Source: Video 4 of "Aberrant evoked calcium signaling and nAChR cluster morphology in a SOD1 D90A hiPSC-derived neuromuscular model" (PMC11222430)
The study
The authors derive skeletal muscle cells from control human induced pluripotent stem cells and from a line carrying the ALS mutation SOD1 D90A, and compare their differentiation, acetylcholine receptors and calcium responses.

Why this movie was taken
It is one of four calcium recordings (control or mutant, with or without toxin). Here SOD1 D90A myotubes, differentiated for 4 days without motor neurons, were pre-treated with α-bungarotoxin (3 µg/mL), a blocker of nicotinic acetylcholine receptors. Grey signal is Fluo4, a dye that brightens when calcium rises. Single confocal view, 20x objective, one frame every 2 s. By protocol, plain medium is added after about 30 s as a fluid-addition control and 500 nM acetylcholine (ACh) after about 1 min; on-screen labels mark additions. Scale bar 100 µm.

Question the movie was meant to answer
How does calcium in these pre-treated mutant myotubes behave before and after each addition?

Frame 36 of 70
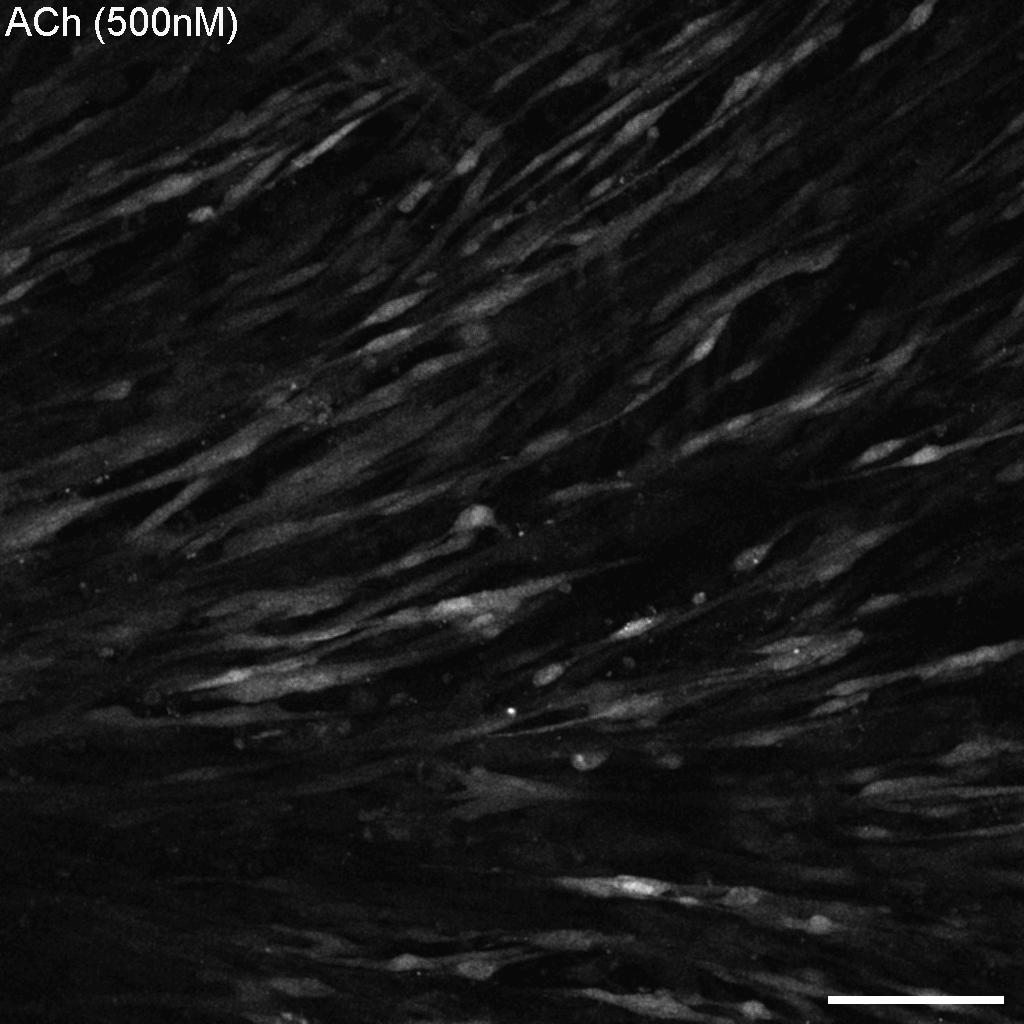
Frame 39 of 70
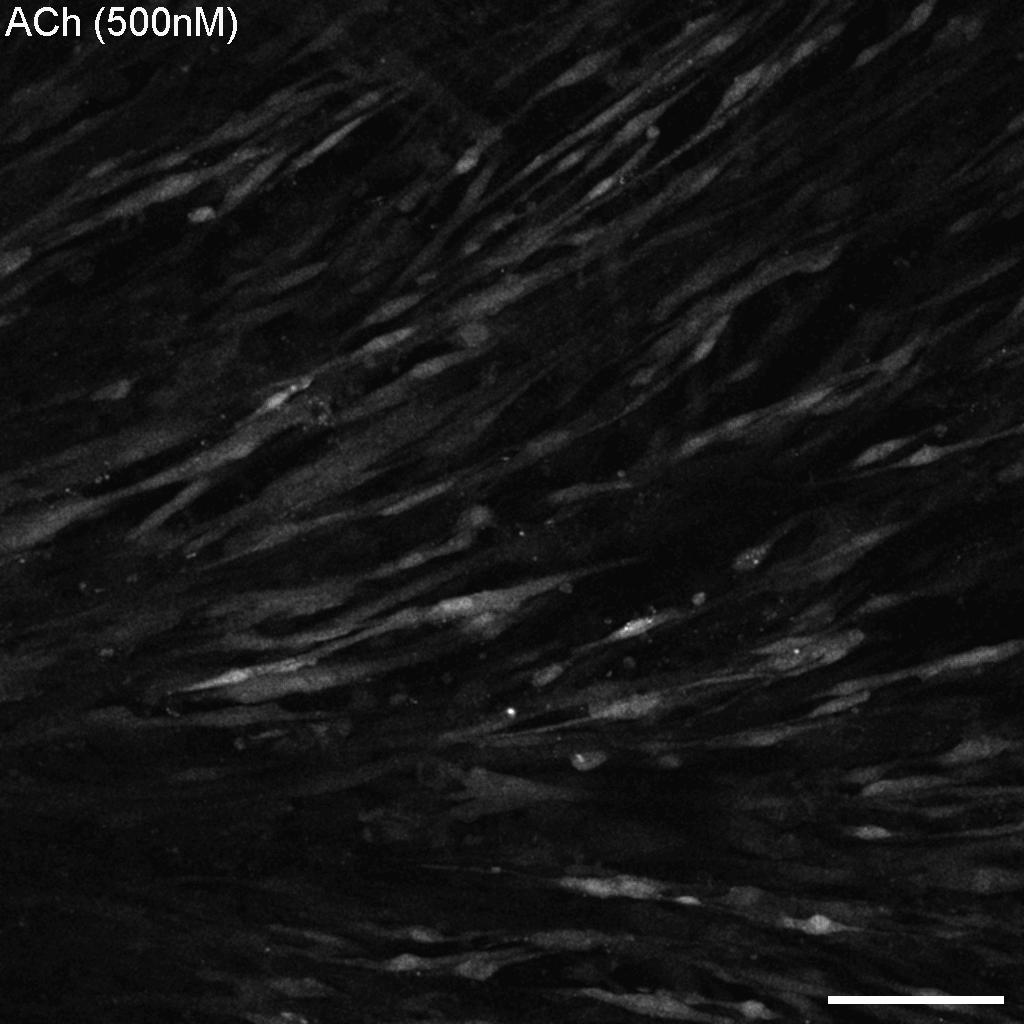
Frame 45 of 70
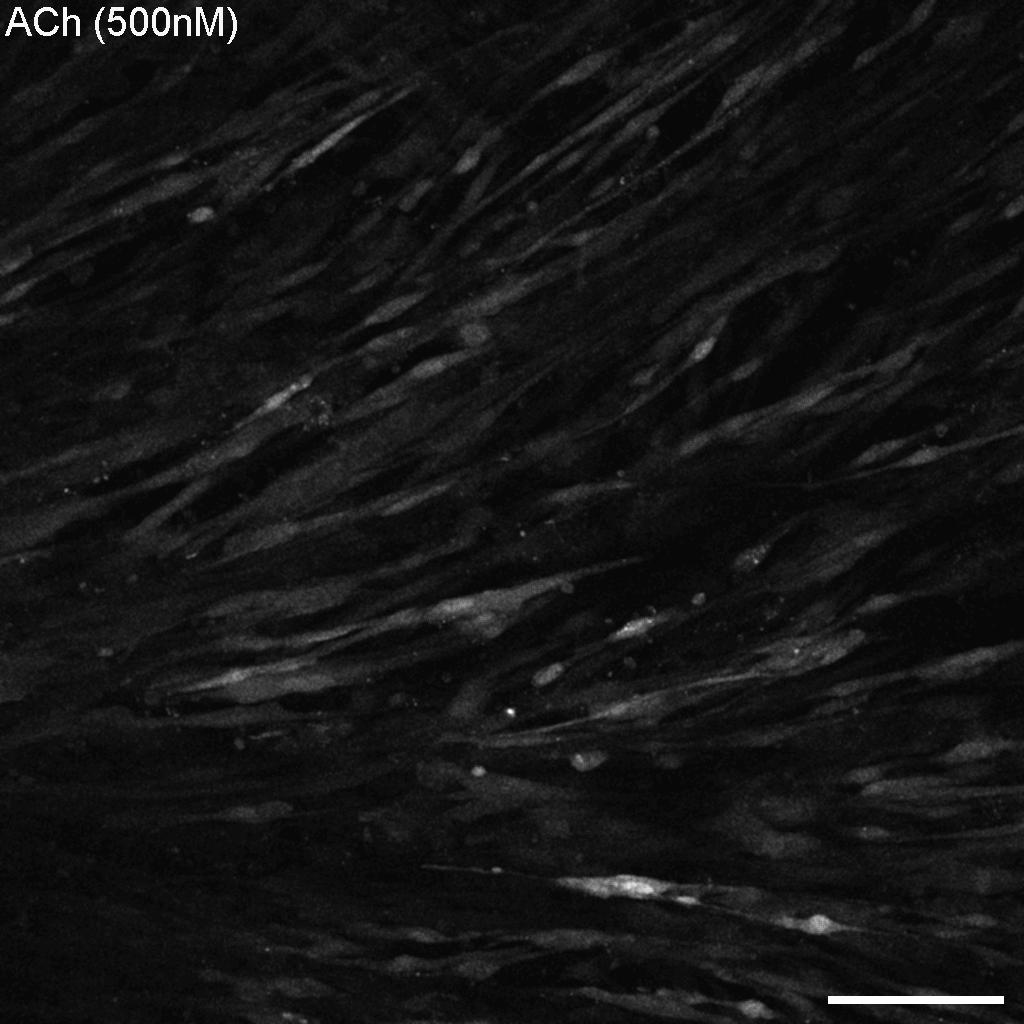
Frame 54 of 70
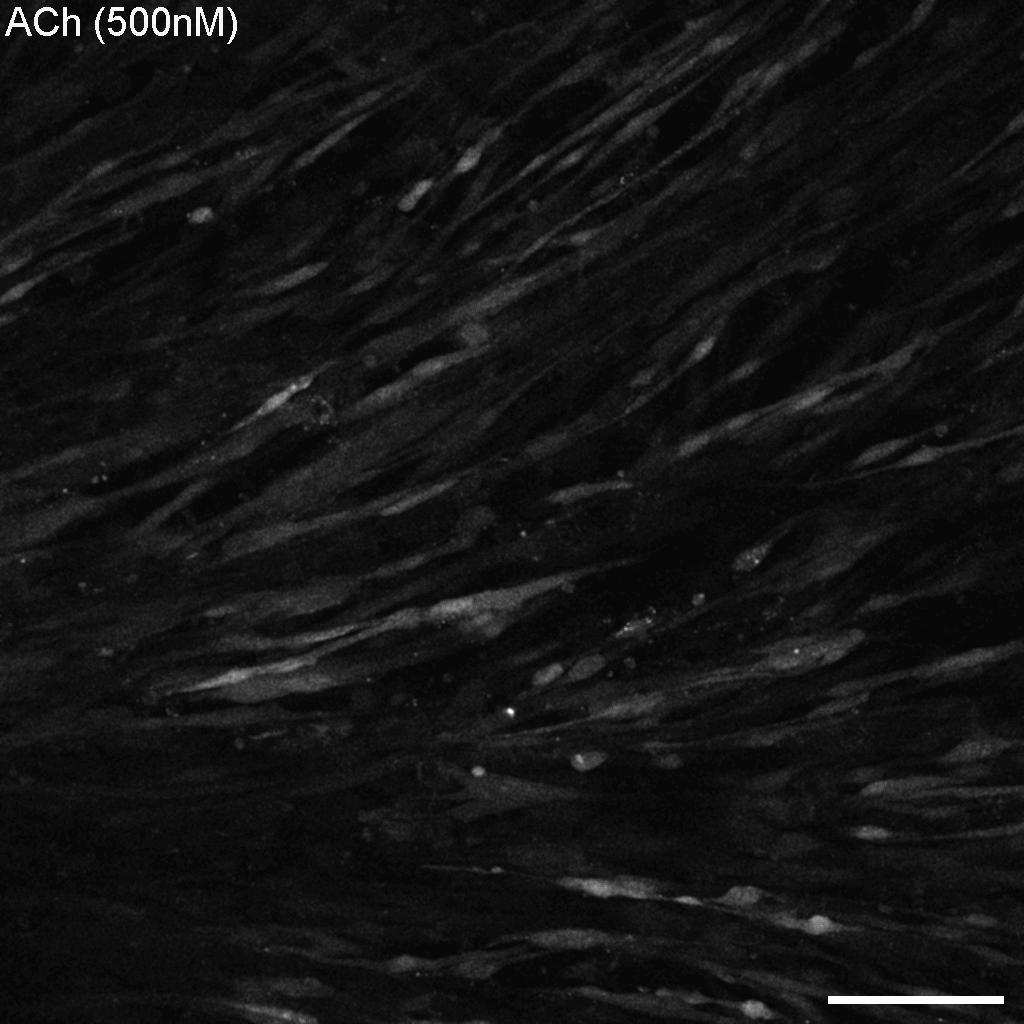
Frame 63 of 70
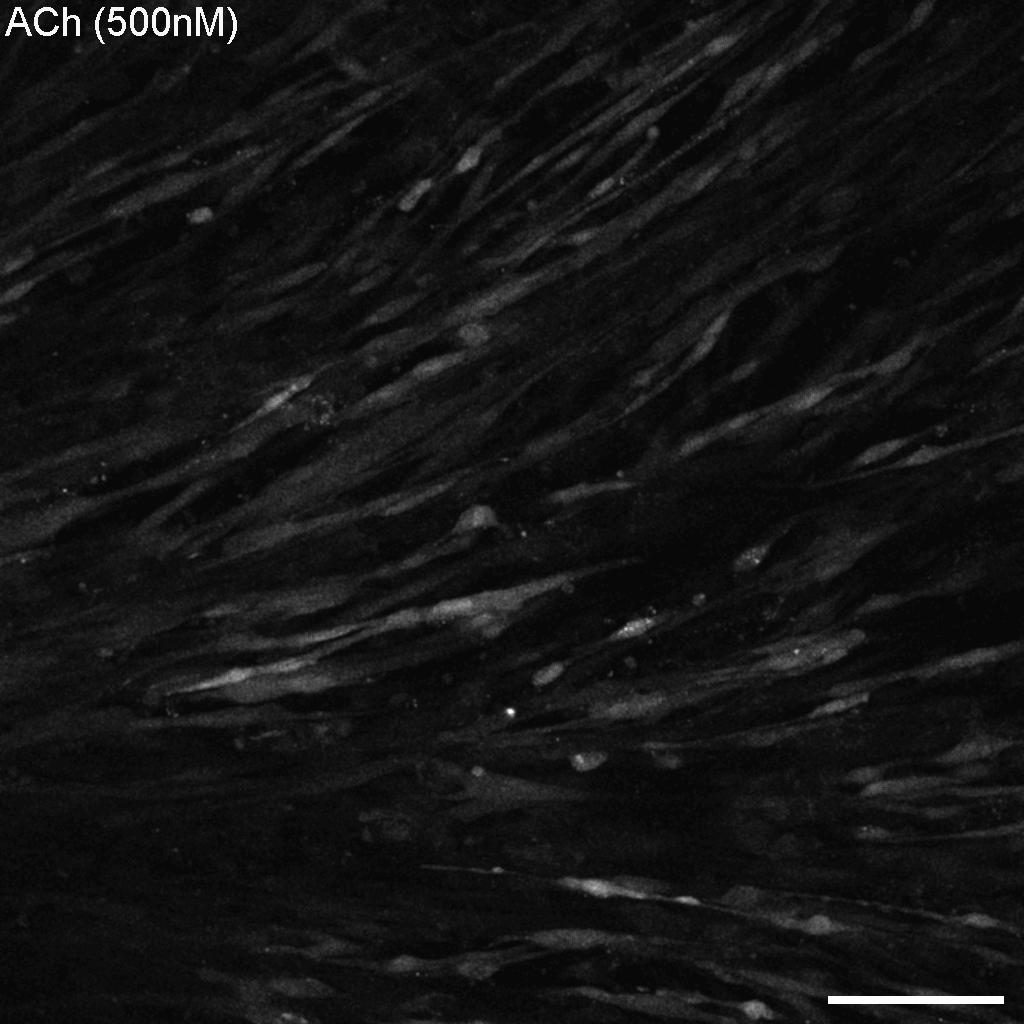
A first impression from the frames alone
Toxin-treated mutant cells answer ACh with one shared calcium rise, then lasting out-of-step firing. Seen: after the shared rise at 60-62 s, about one sampled cell in five (earlier counts) makes repeated sharp calcium jumps until 138 s, without visible run-down. The earlier companion comparison (one field each) found repeated firing in both toxin-treated cultures and in neither untreated one, so it goes with the toxin rather than SOD1 D90A. Inference: a partial block may leave a small lasting depolarization that permits repeated action potentials, while full receptor activation holds sodium channels inactivated. A second possibility is that bungarotoxin-insensitive neuronal-type nicotinic receptors, or muscarinic receptors, carry the residual drive. This would make the toxin a converter of response pattern and not a simple blocker.

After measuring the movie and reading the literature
Toxin-treated muscle cells flicker instead of plateauing
In both recordings of human muscle cells pre-treated with a toxin that blocks acetylcholine receptors, acetylcholine caused one broad calcium rise and then lasting, out-of-step flicker in about 13-15% of sampled spots, which was almost absent (at most 0.3%) in the two untreated recordings; why is untested.

What decides the cause has not been done: there is one public field per condition, no sham pre-treatment in the Methods, no voltage, no occupancy and no antagonist other than the toxin. What follows is a solid description of four fields and an untested mechanism.

Alpha-bungarotoxin is used here as an off-switch: acetylcholine responses that survive it are read as not using muscle nicotinic receptors. In these movies the surviving response has a different form. In the toxin-treated mutant field 478 of 494 spots take their largest step at frame 31 or 32. Most then settle, but 75 of 494, in about 51 groups, make three or more further sharp jumps, uncorrelated between distant cells (-0.007) and without run-down. Tissue shift is sub-pixel and no frames are repeated.

The same count gives 58 of 461 in toxin-treated control cells and only 2 of 616 and 1 of 554 in the untreated fields. Thresholds keep this order; grafted flicker is recovered in 68-93% of untreated spots; the gap persists at matched calcium levels. The mutation is not needed. But with four fields the split has a 1-in-6 chance of arising from wells alone, and acetylcholine arrival and resting brightness also differ.

I narrowly favour reduced receptor current holding cells near threshold, while full activation clamps untreated cells. Two of three named cells hold a plateau before swinging, and control-toxin firing grows as the mean falls. Several measurements go the other way. Per spot, toxin did not lower the mutant peak ratio (3.98 against 3.83 untreated), though it was lower in control (4.55 against 7.27). Untreated mutant cells end at a lower ratio (1.70) than treated ones (2.03) without firing. Mutant-toxin firing does not build up, and some cells fall almost to baseline between jumps. Toxin-insensitive receptors, muscarinic as the authors suggest or nicotinic, remain possible. At one frame per 2 s, 'firing' means calcium jumps, not shown action potentials.

The paper reports peaks and means; Figure 2B' is a flat modest plateau, as averaged unsynchronised cells would give. Supplementary Figure S1 could be read only by legend. The nearest opened paper shows spontaneous repeated firing and strong carbachol depolarization in human stem-cell myotubes; another shows blockers lowering cholinergic peaks. Neither, in what I read, shows a plateau exchanged for firing.

Decisive tests: replicate wells with sham pre-treatment, graded acetylcholine without toxin, atropine versus tubocurarine after toxin, tetrodotoxin, and fast voltage imaging.

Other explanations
1. Well or batch difference unrelated to toxin (maturity, ACh delivery, extra 20-min incubation and wash, fluorescent label on the toxin): about 28%. For: one field per condition, no sham described, 1-in-6 by chance, ACh arrival differs (V4 frames 31-32, V3 mostly 34-36). Toxin fields are also dimmer at rest (about 14-15 grey against 20). Against: both genotypes agree; fast-onset V4 fires while fast-onset V2 does not.
2. Toxin-insensitive receptors (muscarinic or other nicotinic) drive oscillations: about 24%. For: the authors propose a muscarinic residual; the undiminished V4 peak ratio suits a toxin-insensitive drive. Against: jumps lose 61% in 2 s and recur about every 4 s, quick for IP3 waves (established knowledge, not a test); untreated cells should carry the same receptors and must be masked.
3. Saturation or a high plateau hides flicker in untreated cells: about 4%. Against: level matching and 68-93% graft recovery. Remaining weakness: V1 recovery is 68% with absolute scaling, and linear grafting cannot mimic saturated dye.
4. Motion, focus, drift or splicing: about 2%. Against: global drift <=0.3 px from frame 34 in V4, no repeated frames; median local shift at four active cells 0.1-0.3 px, max 0.9 at one.
5. SOD1 D90A as sole cause: rejected by V3. Whether D90A changes the rate cannot be told.

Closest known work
Nearest opened: PMC4672046: human stem-cell myotubes fire repeated action potentials spontaneously, depolarize strongly to carbachol, and give Fluo-4 rises to 100 uM ACh and repeated transients to 0.5 Hz shocks. Same ingredients. Left as new: the switch between a smooth plateau and lasting unsynchronised firing that goes with antagonist pre-treatment.
PMC13264364 (opened in passages): human myotubes, carbachol EC50 1.24 uM, calcium through depolarization and voltage-gated channels; tubocurarine or alpha-subunit antibody reduces or abolishes it. Same class of test; only lowered peaks, no repeated firing in the passages read.
PMC11222430 (source, opened): same movies; peaks and means only.
PMC3828267 (passages): lasting 'smoldering activation' of neuronal nicotinic receptors in cell lines; related principle, no muscle or toxin.
PMC7712960 and PMC4642533, passages only: iPSC muscle; nothing similar seen.
PMC4273590: not opened, abstract opening only: sodium channels and fibrillation in ALS myotubes.
Established knowledge, not tested: depolarizing block and its relief by a non-depolarizing blocker are textbook, so the proposed mechanism would be a new case of a known principle.

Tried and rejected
A purely relative threshold (25%) was rejected: it called noise in dim pre-ACh frames of every movie. Even so it kept the order after ACh (>=3: V1 11/616, V2 32/554, V3 98/461, V4 142/494). With an absolute-only rule (6 grey) the gap shrinks, because bright untreated traces are noisier: >=3 in V1 36/616, V2 21/554, V3 105/461, V4 92/494. V1 pre-ACh events are not trusted, as the field shifts about 14 px between its start and later frames. Cell width: firing in 6.5-18.9% of spots up to 18 um wide in toxin fields, <=0.5% in every untreated class; only 2 to 15 spots exceed 18 um per field, too few to judge. Dim-cell selection rejected: firing is commonest in the brightest toxin-field responders (28.8%, 25.7%). Earlier activity of the same cells does not explain it: pre-ACh event in 5.3% of active against 3.6% of other V4 spots, and 1.7% against 4.0% in V3. Frame 36 as a start was not tested; counts begin at frame 39. Ten literature searches; non-open papers cannot be excluded.

